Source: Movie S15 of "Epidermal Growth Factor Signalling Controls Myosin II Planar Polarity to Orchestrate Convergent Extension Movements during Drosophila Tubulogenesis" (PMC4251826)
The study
The renal tubules of the fly embryo start as short, thick, single-layered epithelial tubes and become long and narrow over about 5 hours, without cell division. The authors use live imaging and genetics to ask how the cells' movements are organised and what part the motor protein Myosin II plays.

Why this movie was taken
It gives a lateral view of one anterior Malpighian tubule in a living stage 15 embryo, so that its distal and proximal regions can be viewed together. Genotype: sqhAX3; sqh-Sqh::GFP; sqh-Sqh::GFP. The tagged Myosin II light chain (Sqh::GFP, white) replaces the missing endogenous one and reports Myosin II. Single panel, one z-plane, filmed for 5.7 min; the printed clock runs from 00:00 to 05:42 (min:s). In the first frame the distal region is outlined in red (looks orange) and the proximal region in yellow; the arrowhead marks the tip cell, at the distal end. The outlines are absent in the last frame. Scale bar 10 µm.

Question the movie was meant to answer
Where is Myosin II seen in each outlined region of the tubule, and does its signal change over time?

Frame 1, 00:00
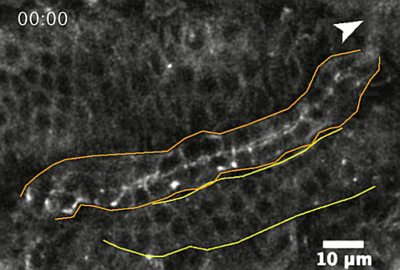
The anterior Malpighian tubule is a single-layered epithelial tube, with its cells' apical faces lining a narrow lumen and their basal faces turned outward. Because its cells no longer divide, it must lengthen by rearrangement: neighbours intercalate, leaving fewer cells around the circumference and more along the length (two around the lumen by stage 16, PMC3898071). In other elongating epithelia, Myosin II pulls on actin at the cell cortex to shrink contacts or deform cells, often in pulses lasting a minute or so. Sqh::GFP is the only regulatory light chain here, so it should report essentially all active motor complexes. The film asks where Myosin II gathers in each region and whether those pools change within minutes.

At the outset, distal cells concentrate Myosin II apically, in a fine, partly doubled line running along the lumen toward the tip cell, with dim cell bodies on either side. A few brighter foci lie away from this line, some near the basal margin; one frame cannot say whether they are transient. The neighbouring proximal cells show weak signal around darker cell interiors, apart from a few isolated small spots, and no lumenal line. The single plane probably misses their lumen and passes nearer their basal or lateral surfaces, so its absence does not show that they lack apical Myosin II.

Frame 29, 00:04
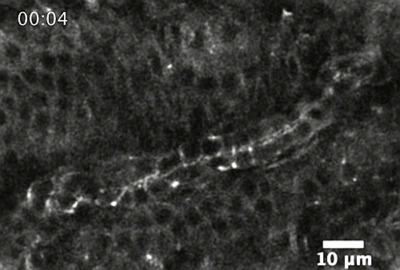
The distal cells hold their Myosin II in the same places over these four seconds. The apical line along the lumen keeps its course, and the brightest foci, both on that line and toward the basal side, stay where they were. These foci are therefore not second-scale flicker, but pulses lasting tens of seconds or longer would not show yet.

With the outlines gone, the basal side of the distal region is easier to read. Two thin, roughly parallel strands of Sqh::GFP run along the border with the proximal region, toward the tip-cell end. Part of them was already visible and the rest lay under the drawn lines, so this is not new recruitment. They probably mark cortical Myosin II at the facing basal surfaces of the two regions, weaker than the lumenal pool. The proximal cells still show only faint signal around dark interiors, with no clear bright patches that come or go.

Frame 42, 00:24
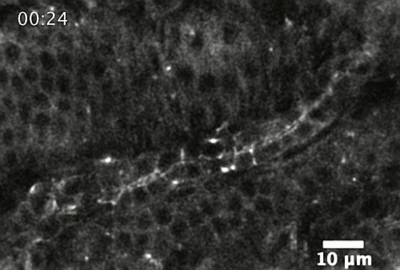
Distal cells now show Myosin II gathering at discrete basal sites within seconds, while their apical pool stays put. Over a mid-tubule cell, on the basal margin facing away from the proximal region, a dim cap of Sqh::GFP brightens to a strong focus by about 00:10 and stays strong. Farther from the tip on the same margin, a faint cortical streak condenses into a focus from about 00:13-00:18 and is still brightening at 00:24. The lumenal line beside it barely changes, so a simple focus shift is a less likely cause. This is probably local recruitment or clustering of motors on basal cortical actin, perhaps the start of contractile pulses, though no matching cell-shape change is visible yet.

The basal pools are not synchronised. At the end farthest from the tip, a bright arc on the proximal-facing side shrinks to a small spot; the focus midway along that side dims, while the paired foci nearer the tip persist. Toward the tip, the facing basal strands weaken as a dark gap opens beside them, so tissue movement through the plane could explain that loss. Proximal cells remain weakly labelled, with no clear pulse.

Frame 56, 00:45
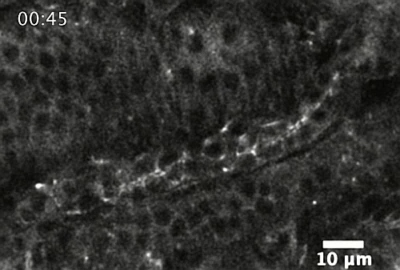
Distal cells now complete a basal Myosin II pulse. The outer focus that condensed around 00:13-00:18 stays bright until about 00:37, then disperses into a faint streak by 00:45, a lifetime of roughly half a minute. Other basal pools follow their own timing: the one over the mid-tubule cell fades to about half by 00:40, just as a thin oblique streak beside it, toward the tip, strengthens and starts to gather; the paired foci shrink to one weaker spot. Meanwhile, the focus at the end farthest from the tip becomes compact and brighter, and a thin streak emerges on the outer margin nearer the tip. Simultaneous gains and losses argue against bleaching and suggest local assembly and disassembly of motors on basal actin.

As its focus fades, the mid-tubule cell shows a larger, rounder dark interior, perhaps cortical relaxation, although a small shift in plane could look the same. The apical pool persists along the lumen, becoming only somewhat more beaded. In the proximal region one small isolated spot slowly dims, but no cell shows a clear pulse; the dark gap beside them lengthens away from the tip, so tissue is still shifting there.

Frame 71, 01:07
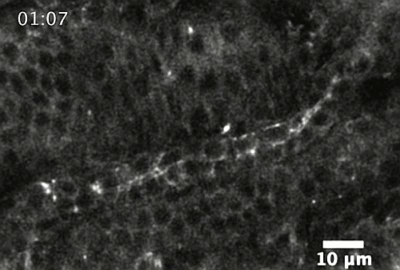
Distal cells now launch several Myosin II pulses with different timing. In the region farthest from the tip, a diffuse arc of Sqh::GFP condenses into a compact cluster by about 01:00 and its thin link toward the lumenal line fades, while a nearby basal streak contracts to a spot. The focus at that end first spreads into a curved band, then gathers 1-2 µm farther in beside a small spot that hardly moves, so redistribution along the cortex is more likely than whole-tissue drift. Motors are probably drawing actin together, or being recruited there.

Other basal pools turn over independently: the outer mid-tubule streak that was already strengthening before 00:45 rounds up, reaches full brightness by about 00:54 and persists; the facing-side spot fades by about 00:52, and another outer streak disperses. The apical line stays throughout, looking thinner and more continuous by 01:07. The gap beside the proximal cells closes, so a plane or tissue shift may contribute here. Proximal cells still show no clear pulse.

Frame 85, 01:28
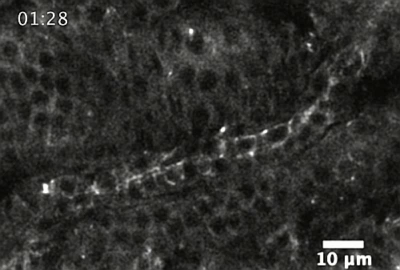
Distal cells continue to gather and release basal Myosin II at separate sites. At the end farthest from the tip, several spots merge into one compact focus by about 01:15-01:18 and remain bright, while the next cluster toward the tip loses intensity and a small basal spot nearby fades. Motors are probably drawing cortical actin together at one site as the network disassembles at others. The outer mid-tubule focus, bright since about 00:52, persists though it looks smaller.

Nearer the tip, a thin streak shortens into a focus between about 01:18 and 01:21, and cross-links appear between the two strands, outlining cells with dark interiors. These links may be lateral cortical Myosin II, but cells coming into sharper focus nearby make a slight plane shift equally plausible; the broader, softer apical line there fits such a shift.

Apical Myosin II otherwise persists along the lumen. Proximal cells show no clear pulse, although a narrow gap reopens beside them.

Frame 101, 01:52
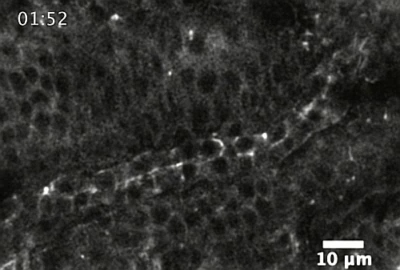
Distal cells now shift Myosin II between neighbouring stretches of cortex. The outer mid-tubule focus loses about half its signal by 01:42 and shrinks to a faint spot by about 01:48, after well over a minute (it was already half-bright by about 00:30). As it fades, a diffuse cross-link just inside it sharpens into a strong arc around the tip-facing end of one cell; the plane cannot show whether that cell or the neighbour it touches holds the motors. Motors may have spread along the cortex from the focus, or assembled separately on lateral actin. Nearby facing-side signal stays steady, so a plane shift alone is unlikely.

Nearer the tip, the outer focus that formed by about 01:21 becomes brighter and more compact by about 01:45 as its link toward the tip fades, consistent with motors drawing actin together. It sits at the end of its cell farthest from the tip. At the opposite end of the region, the far focus keeps its size and brightness, and the reduced cluster beside it remains as a small spot.

The apical line persists along the lumen. Proximal cells show no clear pulse; the lengthening gap beside them and newly visible outer-margin cell outlines indicate some tissue or plane shift.

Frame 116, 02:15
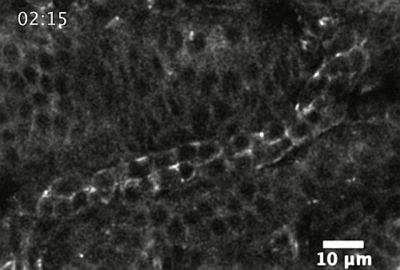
Distal cells disperse some Myosin II pools while building others along the outer basal cortex. The arc around the tip-facing end of the mid-tubule cell thins into a weak outline from about 02:00 and is largely gone by 02:15, so it lasted tens of seconds, like the basal pulses. As it fades, short basal streaks strengthen on the same side, farther from the tip, and a focus starts to build on the proximal-facing side opposite them. Nearer the tip, a hooked focus emerges from about 02:04, and a diffuse patch tightens into a streak along the outer margin, probably as motors gather on cortical actin. The long-lived focus farthest from the tip dims from about 02:04, while the outer focus formed by 01:21 persists, though smaller.

The mid-tubule apical line breaks into segments, with a bright spot beside one cell, and whole cell outlines sharpen. The plane has probably shifted off the lumen, so apical loss is not established and some basal gains may be exaggerated. Proximal cells show no clear pulse, although their gap lengthens away from the tip.

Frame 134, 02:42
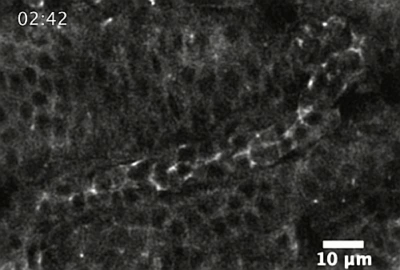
Distal cells end one round of Myosin II pulses near the tip as neighbouring cells begin another. The streak on the outer cortex there brightens and lengthens until about 02:33, then shortens to a compact spot by 02:42 as its link toward the tip fades, consistent with motors drawing actin together. The hooked focus spreads into an arc along one cell's edge, then disperses into a fainter junction-like mesh. The outer focus formed by 01:21 has nearly faded, after about 80 s. At the end farthest from the tip, the focus present since the film began disperses by about 02:40, so some basal pools last well over two minutes.

Farther from the tip than the fading outer focus, the mid-tubule proximal-facing patch already present at 02:15 extends into a strong arc from about 02:21, cupping the far-from-tip end of a dark cell by 02:37, while an outer streak nearby dims. Opposite changes in adjacent cells again argue against bleaching.

Near the tip, the facing basal strand weakens as a complete cell outline appears and the gap beyond it changes shape, so a plane or tissue shift is likely there. The apical line remains segmented, and proximal cells show no clear pulse.

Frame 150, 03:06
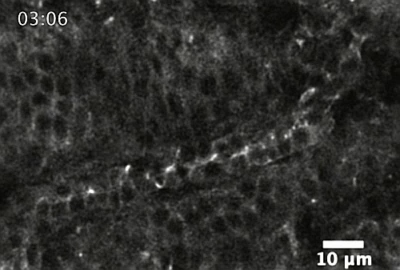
Distal cells finish another basal Myosin II pulse by drawing a broad pool into a smaller one. The mid-tubule arc on the proximal-facing side loses its lateral arm from about 02:49, leaving a bright basal crescent by 02:58 that shrinks by 03:06. Across the tubule, an elongated outer streak rounds up into a compact focus by 03:01, ending 2-3 µm farther from the tip while the lumenal signal beside it stays in place. Both pools finish at the end of their cell farthest from the tip. Both changes fit motors pulling cortical actin together, although detachment from the fading stretches could contribute. The focus farther from the tip brightens again to about 03:00 and persists.

Nearer the tip, the compact outer spot weakens by about 02:54, then the signal there spreads into a curved band about 3 µm farther from the tip. Cell outlines beside it fade together and the tissue margin shifts, so movement through the plane may explain much of this.

A beaded apical line reappears along the lumen as those outlines fade, supporting the earlier view that its segmentation reflected a plane shift rather than apical loss. Proximal cells still show no clear pulse.

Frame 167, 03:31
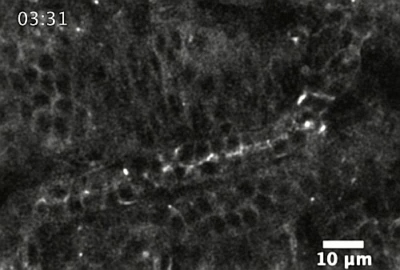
Distal cells near the tip now start a strong round of Myosin II pulses. Diffuse Sqh::GFP beside the end of the apical line gathers into two compact foci by about 03:19, roughly 4 µm apart, and they brighten to 03:31. The one nearer the proximal-facing margin is probably basal; the inner could be apical or lateral. On the outer side, the curved band sharpens into a bright streak as a thin arm extends toward the tip. Motors are probably being recruited and drawing cortical actin together, although outlines change here, so a plane shift may add to it.

Farther from the tip, the mid-tubule basal crescent disperses by about 03:22 while a basal arc grows under a neighbouring cell from about 03:15. The outer focus opposite persists, whereas the one beyond it fades: pulses remain local and unsynchronised. The apical line persists and looks more continuous mid-tubule, though its beads nearer the tip weaken. At the border of the proximal region, a small spot roughly doubles its contrast between 03:15 and 03:31. It reaches about half the contrast of the distal foci and sits where a junction between two proximal cells meets their basal edge, so it may be junctional Myosin II rather than a basal pulse.

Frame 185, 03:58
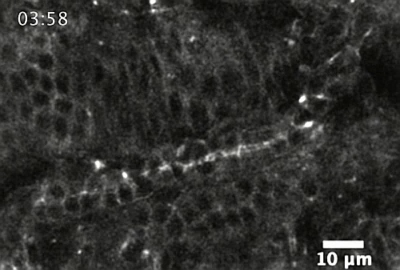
Distal cells now hand Myosin II activity from one stretch of basal cortex to the next. At the end farthest from the tip, diffuse Sqh::GFP on the outer margin appears by about 03:36 and condenses into a bright focus by 03:54, about 7 µm from the outer focus formed by 03:01, which has lasted almost a minute. Meanwhile, the basal arc on the opposite, proximal-facing side shrinks and disperses by about 03:49.

Near the tip, the focus closest to the proximal-facing margin dissolves by about 03:49 while its inner partner persists as a short streak. The outer streak rounds up and its arm shortens, consistent with motors drawing actin together. Mid-tubule, an outer streak softens as a thin arc outlines its cell; spreading along the cortex or a slight plane shift could explain this.

The apical line persists, more continuous and doubled toward the tip, probably both lumenal faces. In the proximal cells, the small border spot stretches along its junction from about 03:36 and fades by about 03:50. Its lifetime of some 40 s resembles a distal pulse, but it stays much weaker and follows the junction, so it is at most a weak junctional fluctuation.

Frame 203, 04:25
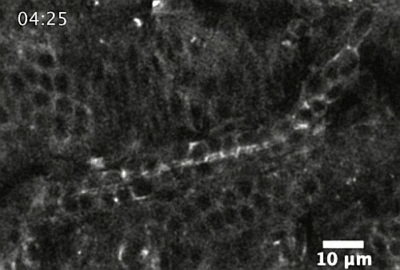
Distal cells release the Myosin II pulses near the tip while other cells farther along the tubule start new ones. The outer focus there weakens from about 04:12. Its inner partner, which had built from about 03:10, stays strong to about 04:16 and then fades, after some 75 s. Complete cell outlines appear beside both, so a plane shift may exaggerate the loss.

On the proximal-facing side, toward the end farthest from the tip, a faint basal line becomes an arc beneath one dark cell between about 04:07 and 04:12 and keeps brightening, and a small spot gathers under the next cell away from the tip. Opposite, the focus formed by 03:54 loosens into a dimmer patch, probably as motors disperse, while the one present since 03:01 shrinks but remains. Mid-tubule, a short streak over one cell's outer basal surface slides about 2 µm and gathers at the corner farthest from the tip by 04:21-04:25. The lumenal line beneath it does not move, so this looks like flow or recruitment along the cortex rather than drift.

Apical Myosin II stays along the lumen as a doubled line with short cross-links, perhaps cell junctions meeting the lumen. Proximal cells still show no clear pulse.

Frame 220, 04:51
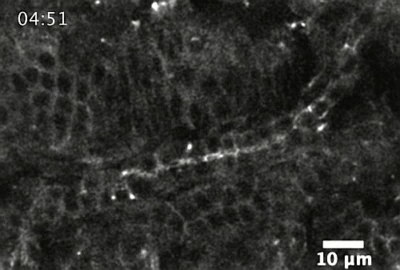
Distal cells now draw two extended basal Myosin II pools into compact foci. Beneath the dark cell on the proximal-facing side, the arc formed by 04:12 loses its tip-ward arm and is left as a bright corner by 04:51. Across the tubule, the mid-tubule cell's thin arc fades by about 04:34 while its basal corner tightens into a small bright spot. Both pools end at the corner of their cell farthest from the tip, as two did around 03:01, which suggests that these cells are polarised along the tubule. Both changes fit motors gathering cortical actin, although the fading arms may simply disassemble.

Near the tip, the patch beside the end of the lumenal line disperses by about 04:46 as a diffuse pool on the proximal-facing side condenses into a strong focus. This local handover argues against bleaching. Farther toward the tip, cell outlines blur, so the plane or tissue is shifting there.

At the opposite end, the outer patch fades, while the focus present since 03:01 now joins the lumenal line; it may therefore be partly apical or junctional rather than purely basal. Apical Myosin II persists elsewhere. Proximal cells gain only a thin junction-like outline, without a clear pulse.

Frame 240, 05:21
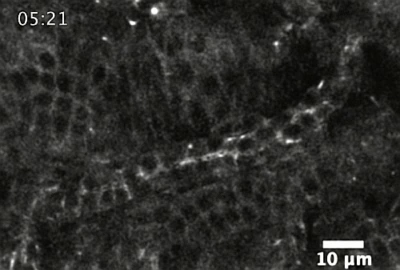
Distal cells near the tip now pass Myosin II activity along the basal cortex. The strong proximal-facing focus present at 04:51 holds to about 04:55, then disperses by about 05:10. As it goes, signal gathers at the edge of a neighbouring cell farther from the tip and becomes a bright basal arc beneath it by 05:16-05:21. On the outer side, a streak nearest the tip brightens and shortens into a compact focus, while another builds mid-tubule from about 05:01. These opposed changes fit local recruitment and contraction of cortical actomyosin, each cell keeping its own timing.

At the end farthest from the tip, the focus present since 03:01 and the basal corner fade by about 05:16, after a row of cell outlines begins to appear. Part of the lumenal line disappears there too, so a plane shift probably contributes.

Mid-tubule, apical Myosin II persists, though its extension toward the tip fades as dark cell interiors enter the plane. Proximal cells still show no clear pulse.

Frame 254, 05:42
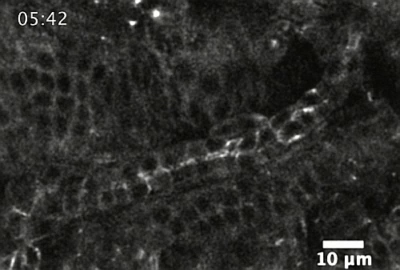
Distal cells carry their basal Myosin II pulses through to the end of the film. Near the tip, the proximal-facing arc tightens into a brighter streak by about 05:31-05:34, then shrinks by 05:42 as its bright part shifts about 1 µm toward the tip, still cupped around its cell. The outer focus nearest the tip dims by about 05:31, and a small spot forms about 2 µm farther from the tip, consistent with motors dispersing and reassembling along the cortex.

Mid-tubule, the outer streak shortens as links to the lumenal line sharpen, probably lateral cortical Myosin II. Another lateral outline and a faint cell outline on the outer side also appear, so a plane shift may contribute. The apical line persists.

Over 5.7 min, distal cells show a lasting apical pool and asynchronous basal pools, most lasting about 30-80 s but a few two minutes or more. Proximal cells show at most one weak junctional fluctuation and no clear basal pulse in this plane. Repeated basal contraction could help cells intercalate, but no neighbour exchange is resolved here.

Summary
The tubule must lengthen without cell division, so its cells have to rearrange around the lumen. Distal cells keep two Myosin II pools. The apical pool lines the lumen throughout; its breaks around 02:15-02:42 coincide with whole cell outlines entering the plane, and the line returns by 03:06. The basal pool is pulsatile. An outer focus condenses at 00:13-00:18 and disperses by 00:45; others follow mid-tubule (about 00:30-01:42), near the tip (01:18-02:40, 03:10-04:25) and on the proximal-facing side (arc strong by 02:21, gone by 03:22; another by 05:16-05:21). Most stay above half-brightness for about 30-80 s, but a few sites last two minutes or more. Neighbouring cells gain and lose signal independently. Broad arcs often shrink to compact foci, as expected if motors draw cortical actin together, and several end at the side of the cell farthest from the tip. Proximal cells stay weakly labelled: one weak junctional spot rises and fades (03:15-03:50), and no clear basal pulse appears. Repeated basal contraction could help cells intercalate, but no neighbour exchange is resolved, and tissue movement through the single plane exaggerates some changes.

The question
Partly answered. In the distal region, Myosin II forms a persistent apical line along the lumen and changing basal foci and arcs, with some probably lateral signal. The basal signal clearly changes within tens of seconds: compare foci at 01:07, the mid-tubule arc at 02:42, different foci at 03:58 and the arc near the tip at 05:42. Opposed changes in neighbouring cells argue against bleaching or uniform focus drift. In the proximal region, signal is weak and mostly junction-like; its one transient reaches about half the contrast of distal foci. That regional difference is suggestive, not conclusive: the plane never clearly shows the proximal lumen and may miss its basal cortex. The authors' companion Movie S14 is described as showing no polarised pulses in proximal cells, which agrees.

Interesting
1. Basal activity passes between nearby sites, as near the tip at 04:46 and 05:10-05:21. Neighbours might trigger one another mechanically, or pulse independently and appear linked by chance. Low confidence. Test by cross-correlating pulses in volumetric movies, then laser-cutting one pulsing cortex.

2. Arcs shrink into foci at the end of the cell farthest from the tip (two by 03:01, two by 04:51). This suggests polarised contractile flow of basal actomyosin, and the authors' Movie S10 is described as showing pulses in the proximal cortex. But the arc at 01:52 cups a tip-facing end, the last arc shifts toward the tip, and a single label cannot assign signal at a shared border. Moderate confidence. Image Sqh::GFP with mosaic membrane markers, measure flow and pulse position in each cell, and inhibit Rho kinase.

3. A few sites outlast the rest: one at the end farthest from the tip from the start to about 02:35, and one outer pool that appears as a streak by 02:09, rounds up by 03:01, joins the lumenal line by 04:51 and is gone by 05:16. They could be stable junctional pools or successive pulses at one site. Low confidence, since the plane shifts. Test with three-dimensional imaging alongside a junction marker, and photobleaching recovery to compare their turnover with brief foci.

